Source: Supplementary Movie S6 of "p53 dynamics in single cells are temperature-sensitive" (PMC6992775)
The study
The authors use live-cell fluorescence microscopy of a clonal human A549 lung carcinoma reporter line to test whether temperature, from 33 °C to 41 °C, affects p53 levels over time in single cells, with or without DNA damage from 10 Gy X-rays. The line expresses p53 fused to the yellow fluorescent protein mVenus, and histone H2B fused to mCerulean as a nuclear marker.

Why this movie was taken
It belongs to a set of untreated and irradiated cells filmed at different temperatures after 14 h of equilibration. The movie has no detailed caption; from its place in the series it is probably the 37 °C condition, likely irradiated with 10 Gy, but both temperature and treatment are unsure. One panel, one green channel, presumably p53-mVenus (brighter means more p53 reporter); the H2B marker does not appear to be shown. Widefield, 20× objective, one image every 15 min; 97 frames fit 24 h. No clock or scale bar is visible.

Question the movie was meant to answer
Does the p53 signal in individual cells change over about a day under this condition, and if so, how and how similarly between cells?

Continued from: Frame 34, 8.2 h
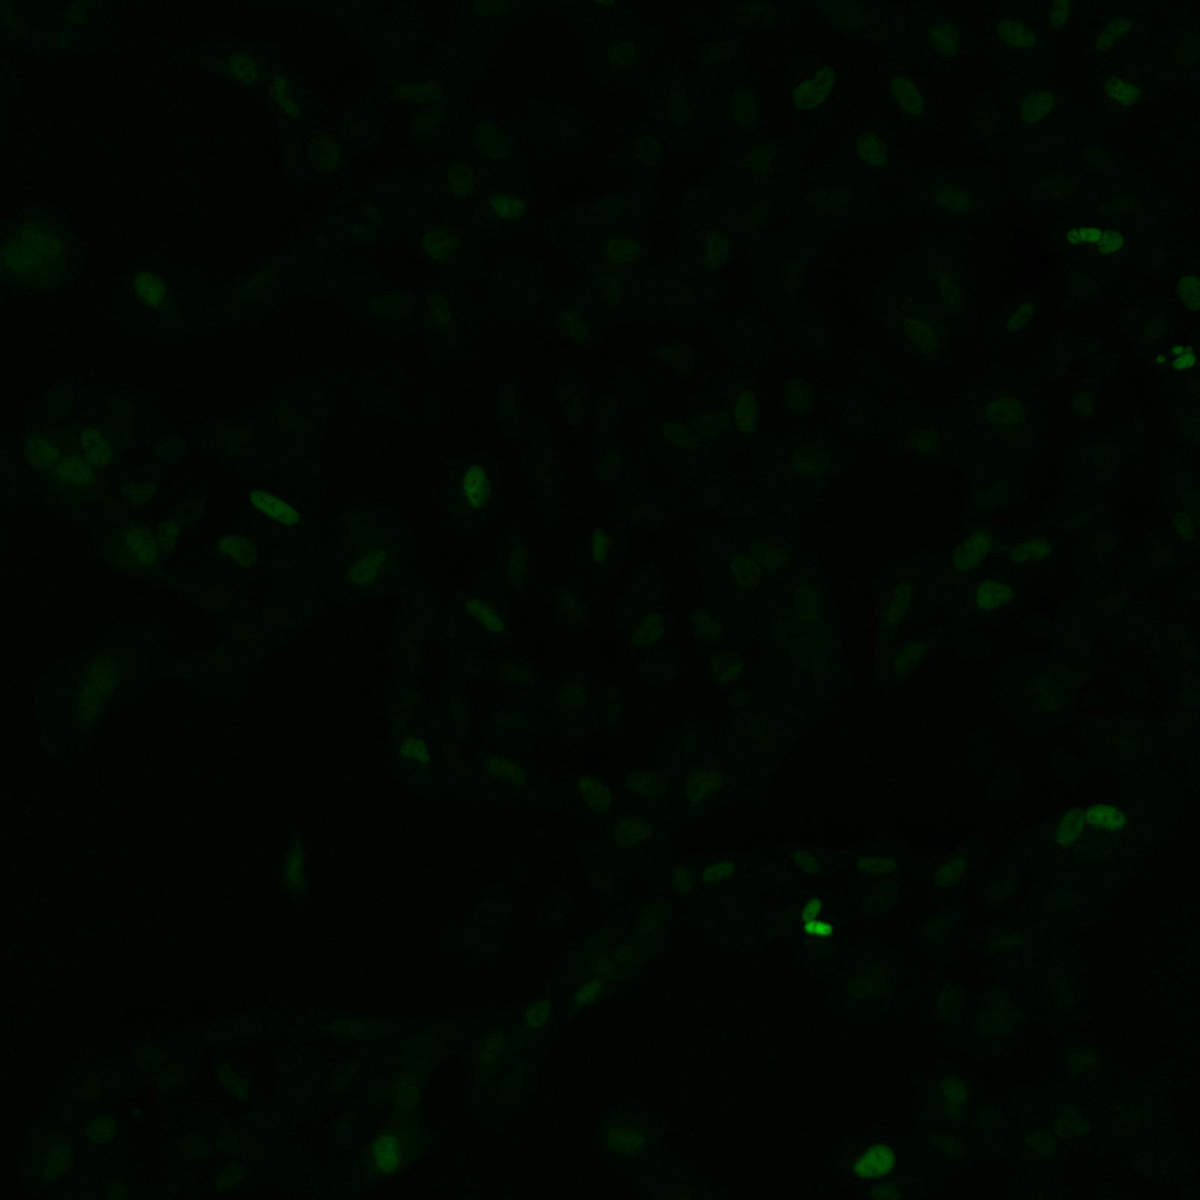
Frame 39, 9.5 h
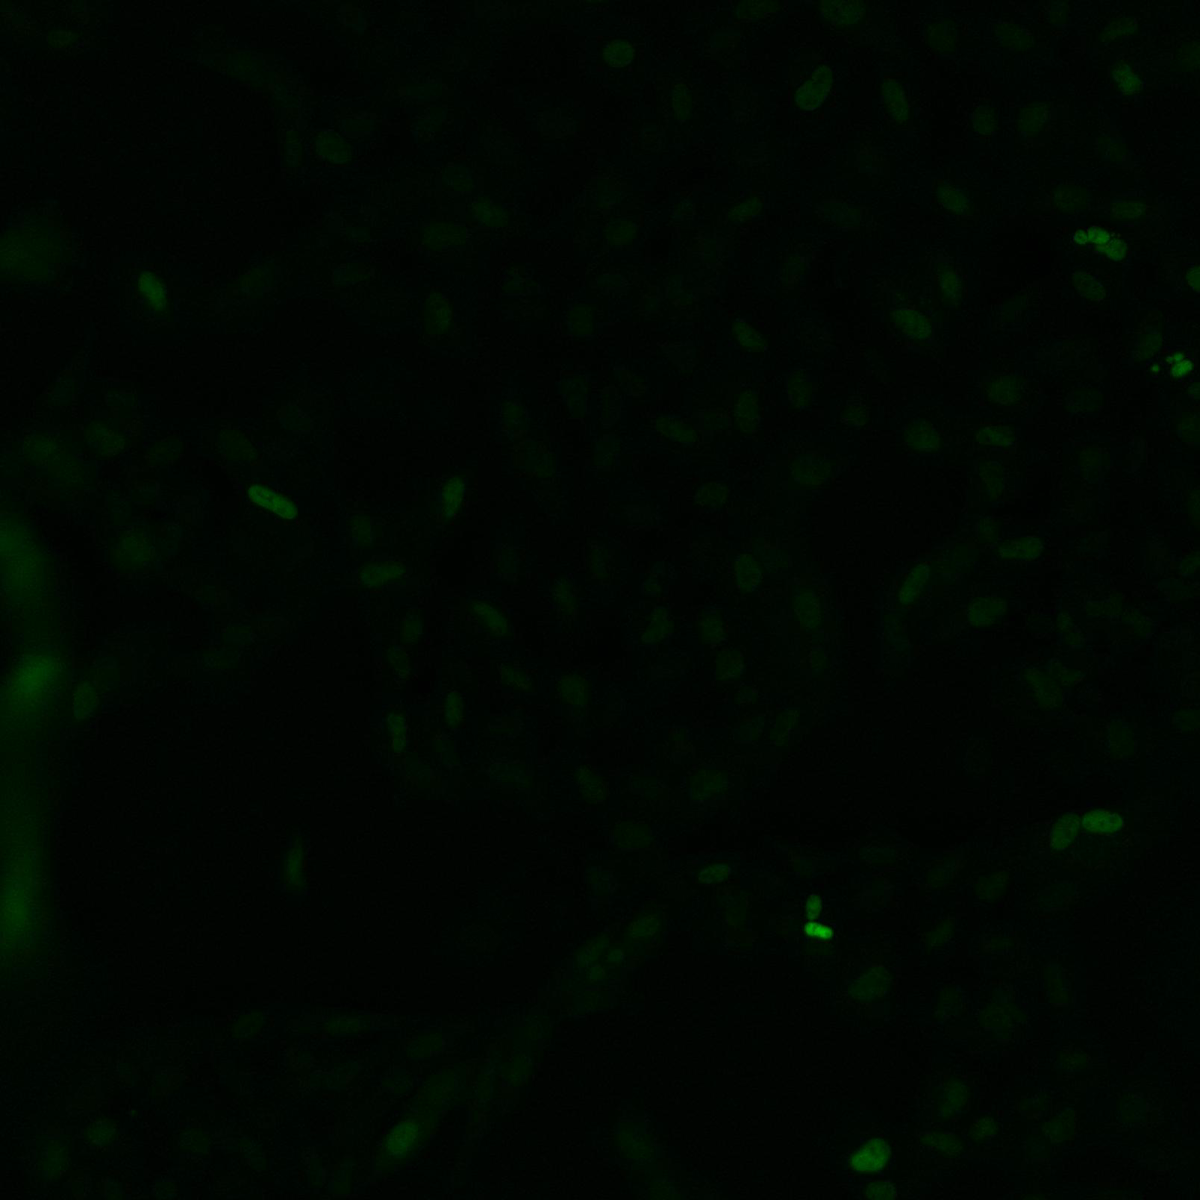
P53 passes a second shared low near 8.8 to 9.0 h and then begins to rise again, probably as MDM2 and Wip1 decay once more. Losses dominate until about 8.8 h and gains after 9 h, so over the whole interval the two nearly balance. In the upper right, several ovals lose p53-mVenus stepwise while keeping their outlines, but as many neighbours gain. The rounded nucleus beside the gap right of the central colony also dims, and its upper neighbour fades. An elongated cell at that gap's border instead gains p53, as do large ovals below the upper-right group and two nuclei at the central colony's lower left edge.

The mixture shows that the loops are spreading in phase, yet the common low shows that they have not lost step. The small adjacent pair holds high, and the large oval at the lower margin is still slowly gaining, consistent with sustained signalling or weak feedback.

The fragmented nucleus's row bends back into a cluster while its p53 increases further, so its earlier stretching was reversible. The abrupt, defocused glow at the left edge is probably floating material, not p53 induction.

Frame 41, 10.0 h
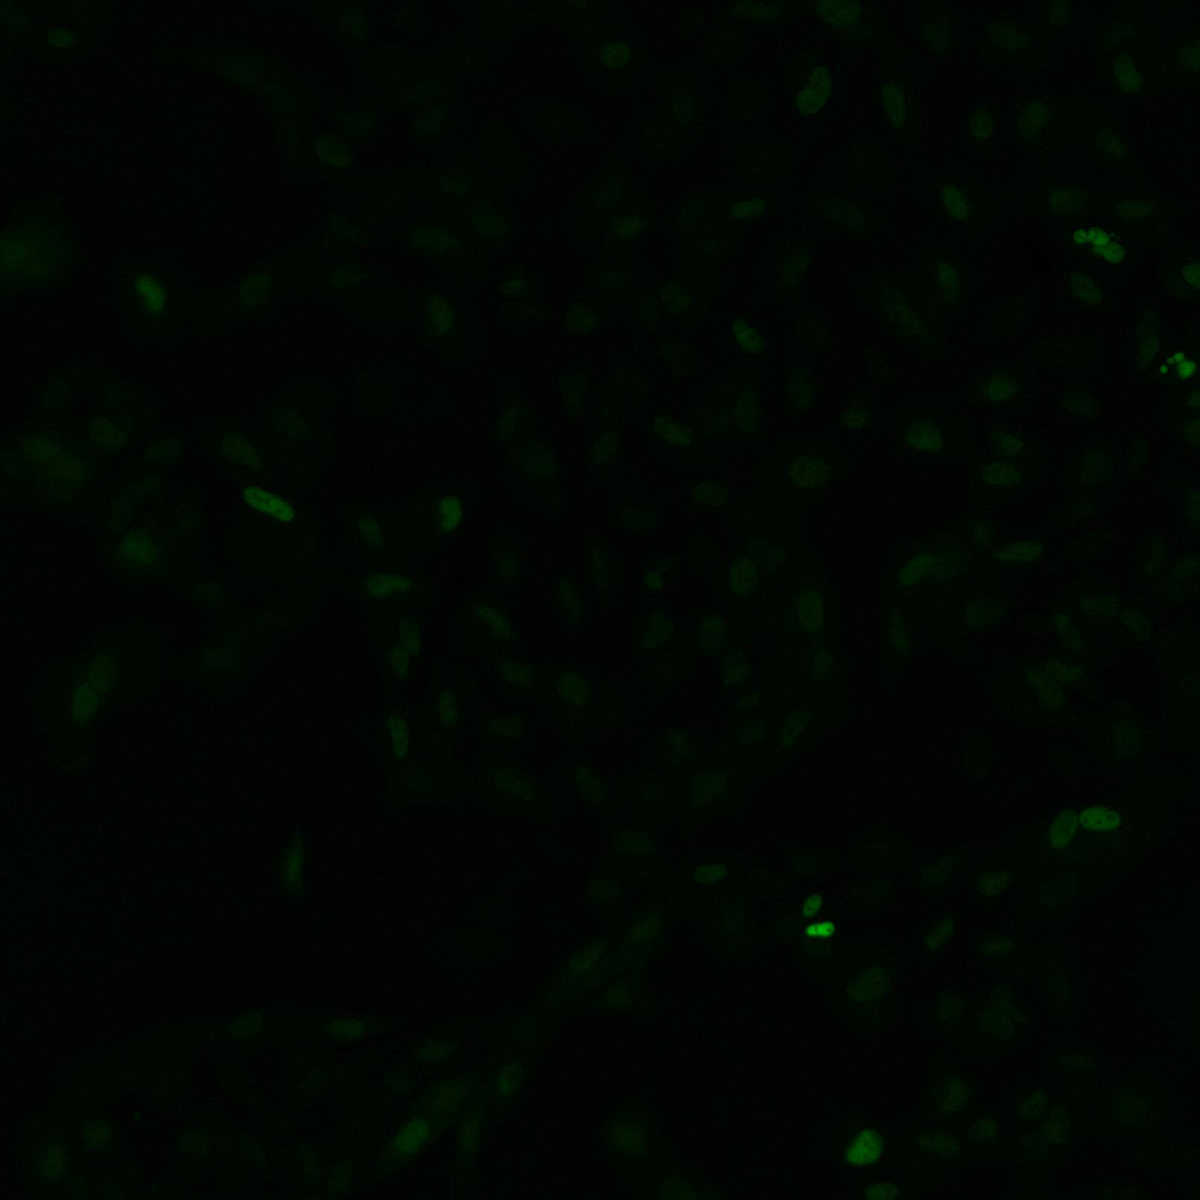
A third, weaker rise in p53 is under way: between 9.5 and 10.0 h about two in three nuclei barely change in this half hour, but those that gain p53-mVenus outnumber those that lose it by more than two to one, most clearly in the left and central colonies. The large oval between the central colony and the right-hand ovals, low at 9.2 h, is regaining its signal, and so is a small upper-right nucleus that hardly moves. The smaller amplitude would follow if damage signalling weakens or if cells drift further out of phase.

Some cells run against this trend. One bright, compact oval in the upper right loses most of its intensity by 9.8 h and is a faint, elongated patch by 10.0 h. That drop is fast even for MDM2-driven turnover, so nuclear spreading or a move out of focus probably contributes, especially as neighbours stay distinct. The small adjacent pair and the large lower-margin oval stay p53-rich.

The left-edge glow is gone by 9.8 h, which supports floating material rather than p53 induction.

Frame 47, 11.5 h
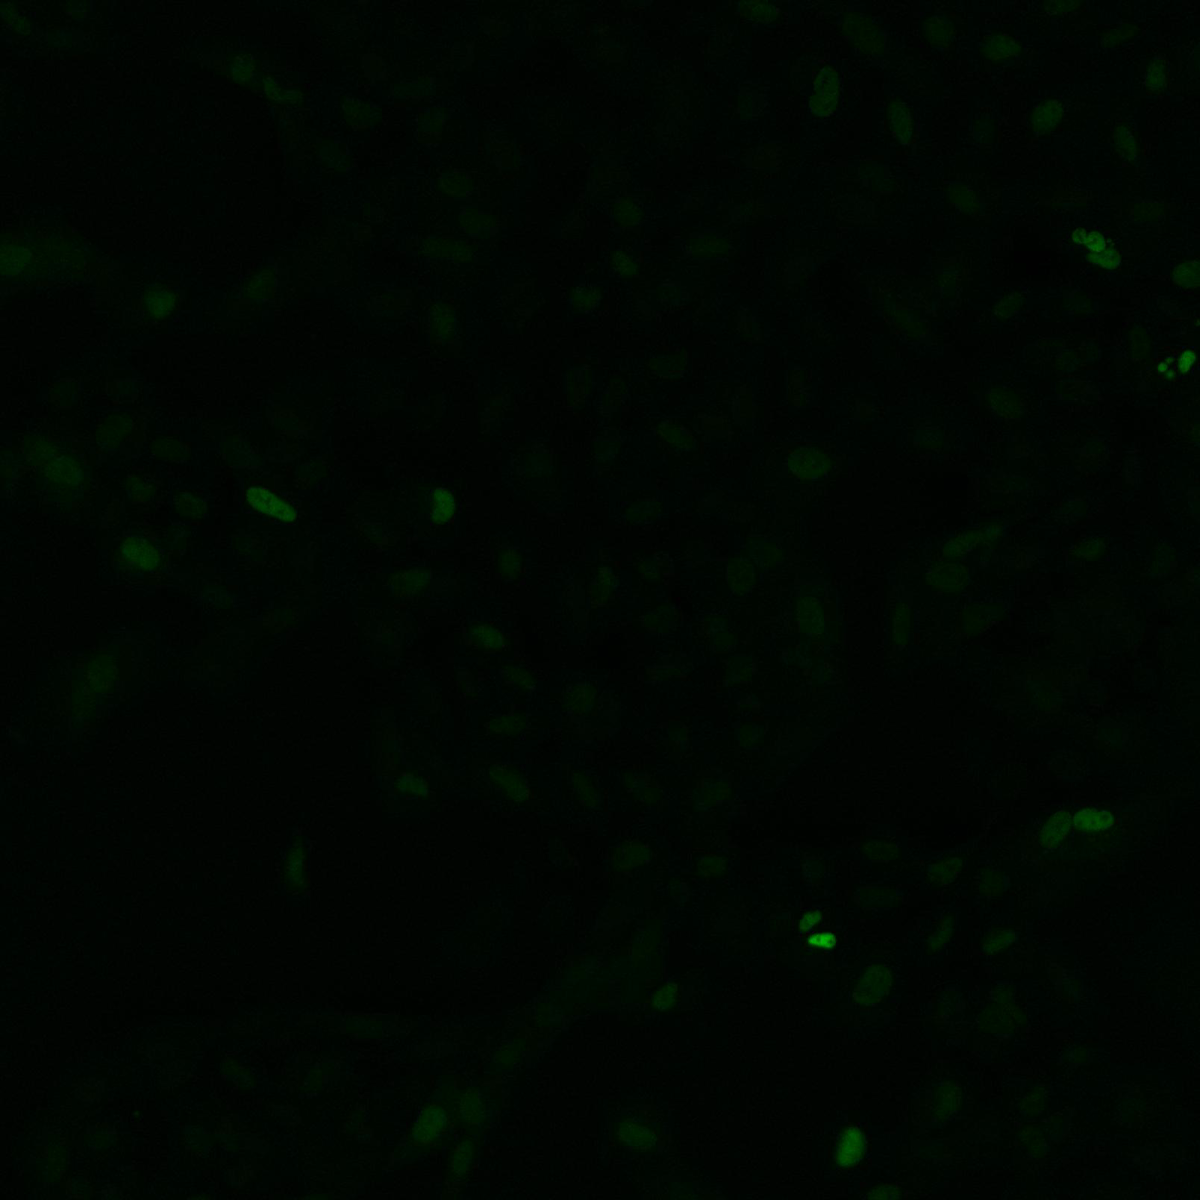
The third p53 pulse peaks and falls, so degradation again gains the upper hand in most colonies. The crest comes near 10.5 h on average, about 3.5 to 4 h after the second, and between 10.0 and 11.5 h losses of p53-mVenus outnumber gains by nearly two to one. Along the left margin of the central colony, elongated nuclei fade mostly between 10.2 and 10.8 h, a pace compatible with MDM2-driven turnover, though migration or nuclear flattening could shorten it. Several right-hand ovals fall almost to background.

Peak times now differ by an hour or more between cells. Nuclei inside the same margin and several gap-lining cells in the lower right colony gain gradually, and the large oval between the central colony and the right-hand ovals holds its third rise to 11.5 h.

One nucleus above the central colony stretches as its p53 recovers to a peak near 10.8 h, then compacts again with only a slight loss, so shape change alone need not dim a cell. The small pair and the lower-margin oval still resist shut-off.

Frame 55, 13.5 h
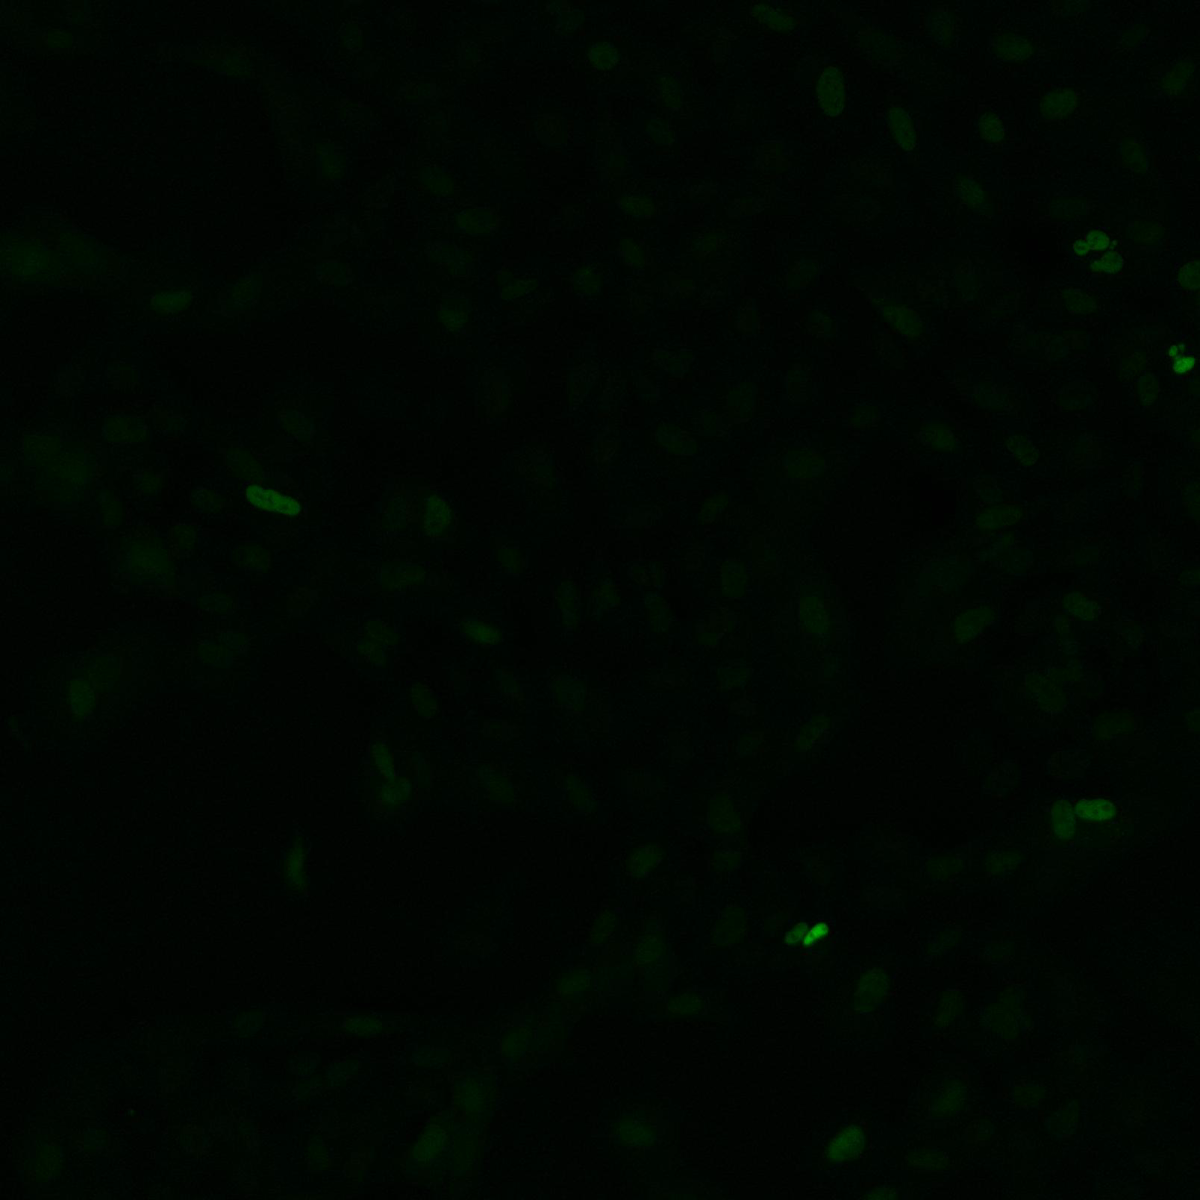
P53 degradation is outpacing synthesis in more cells, including some that were still high at 11.5 h. The large oval between the central colony and the right-hand ovals loses about half of its p53-mVenus between 11.8 and 12.8 h, closing its third pulse at a pace compatible with MDM2-driven turnover. The p53-rich nucleus above the central colony falls more gradually, and several gap-lining nuclei that had just gained fade again. The lower-margin oval, which had gained p53 for more than 11 h, now loses nearly half within two hours, so its shut-off too was delayed rather than absent.

Other cells are moving the opposite way: an oval at the edge right of the gap becomes more distinct after about 12.2 h, as do a small nucleus in the upper right and one near the top, so the loops remain out of phase. Pulses are now too scattered and too small to show a strong common crest.

The small adjacent nuclei draw together and turn side by side; one stays p53-rich while its partner remains dimmer, so close contact has not equalised their p53. The elongated left-colony nucleus and the pair farther right also hold p53, which argues against strong bleaching.

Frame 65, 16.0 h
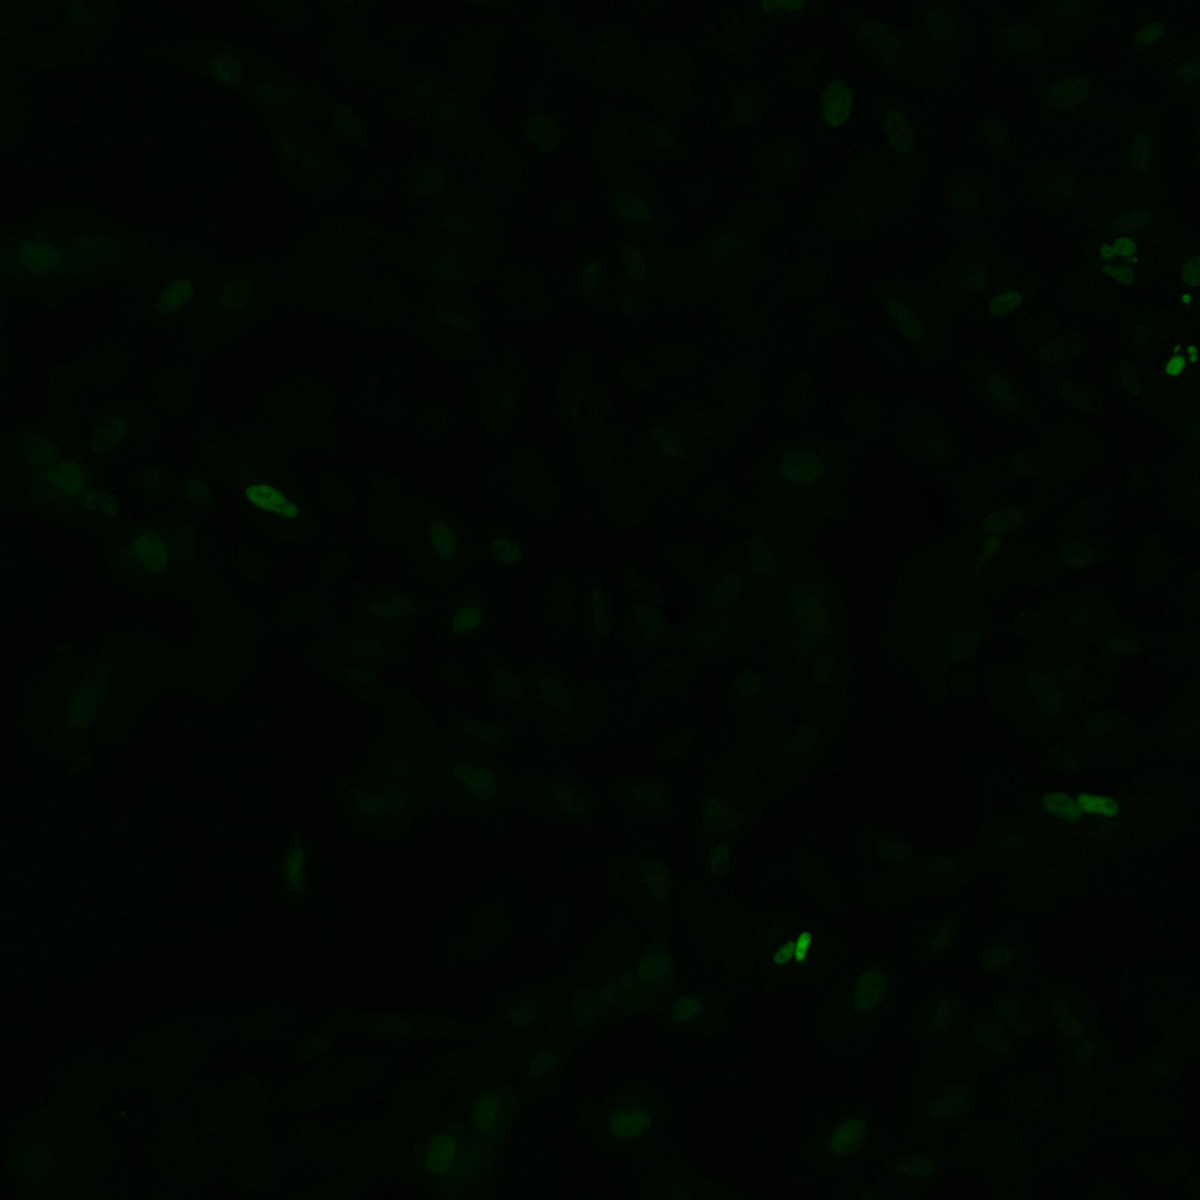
Individual p53 pulses continue, now with separate timing. A small upper-right nucleus that hardly moves is the clearest case: its p53-mVenus crested near 2.8 and 10.0 h, crests again near 14.2 h and is low by 16.0 h. The oval right of the gap and a nucleus near the top, both distinct at 13.5 h, fade almost to background. Others rise in their place: a nearby upper-right nucleus climbs from background to a peak near 16 h, and the large oval above the central colony's right side completes another rise about 4 h after its last. A spacing near 4 h in cells that no longer agree in phase is what free-running feedback loops would give.

Two overlapping nuclei at the central colony's lower left margin blur into a smear between about 14.2 and 15.2 h, so this loss need not mean p53 turnover.

The small pair rotates while its brighter member stays p53-rich, and the long-bright left-colony nucleus now has a small lobe at one end, perhaps from deformation or an overlapping body. These cells and the p53-rich pair farther right keep their signal, whereas the fragmented nucleus has lost about two fifths of its signal and the lower-margin oval dims further. Steady cells beside fading ones make bleaching a minor cause.

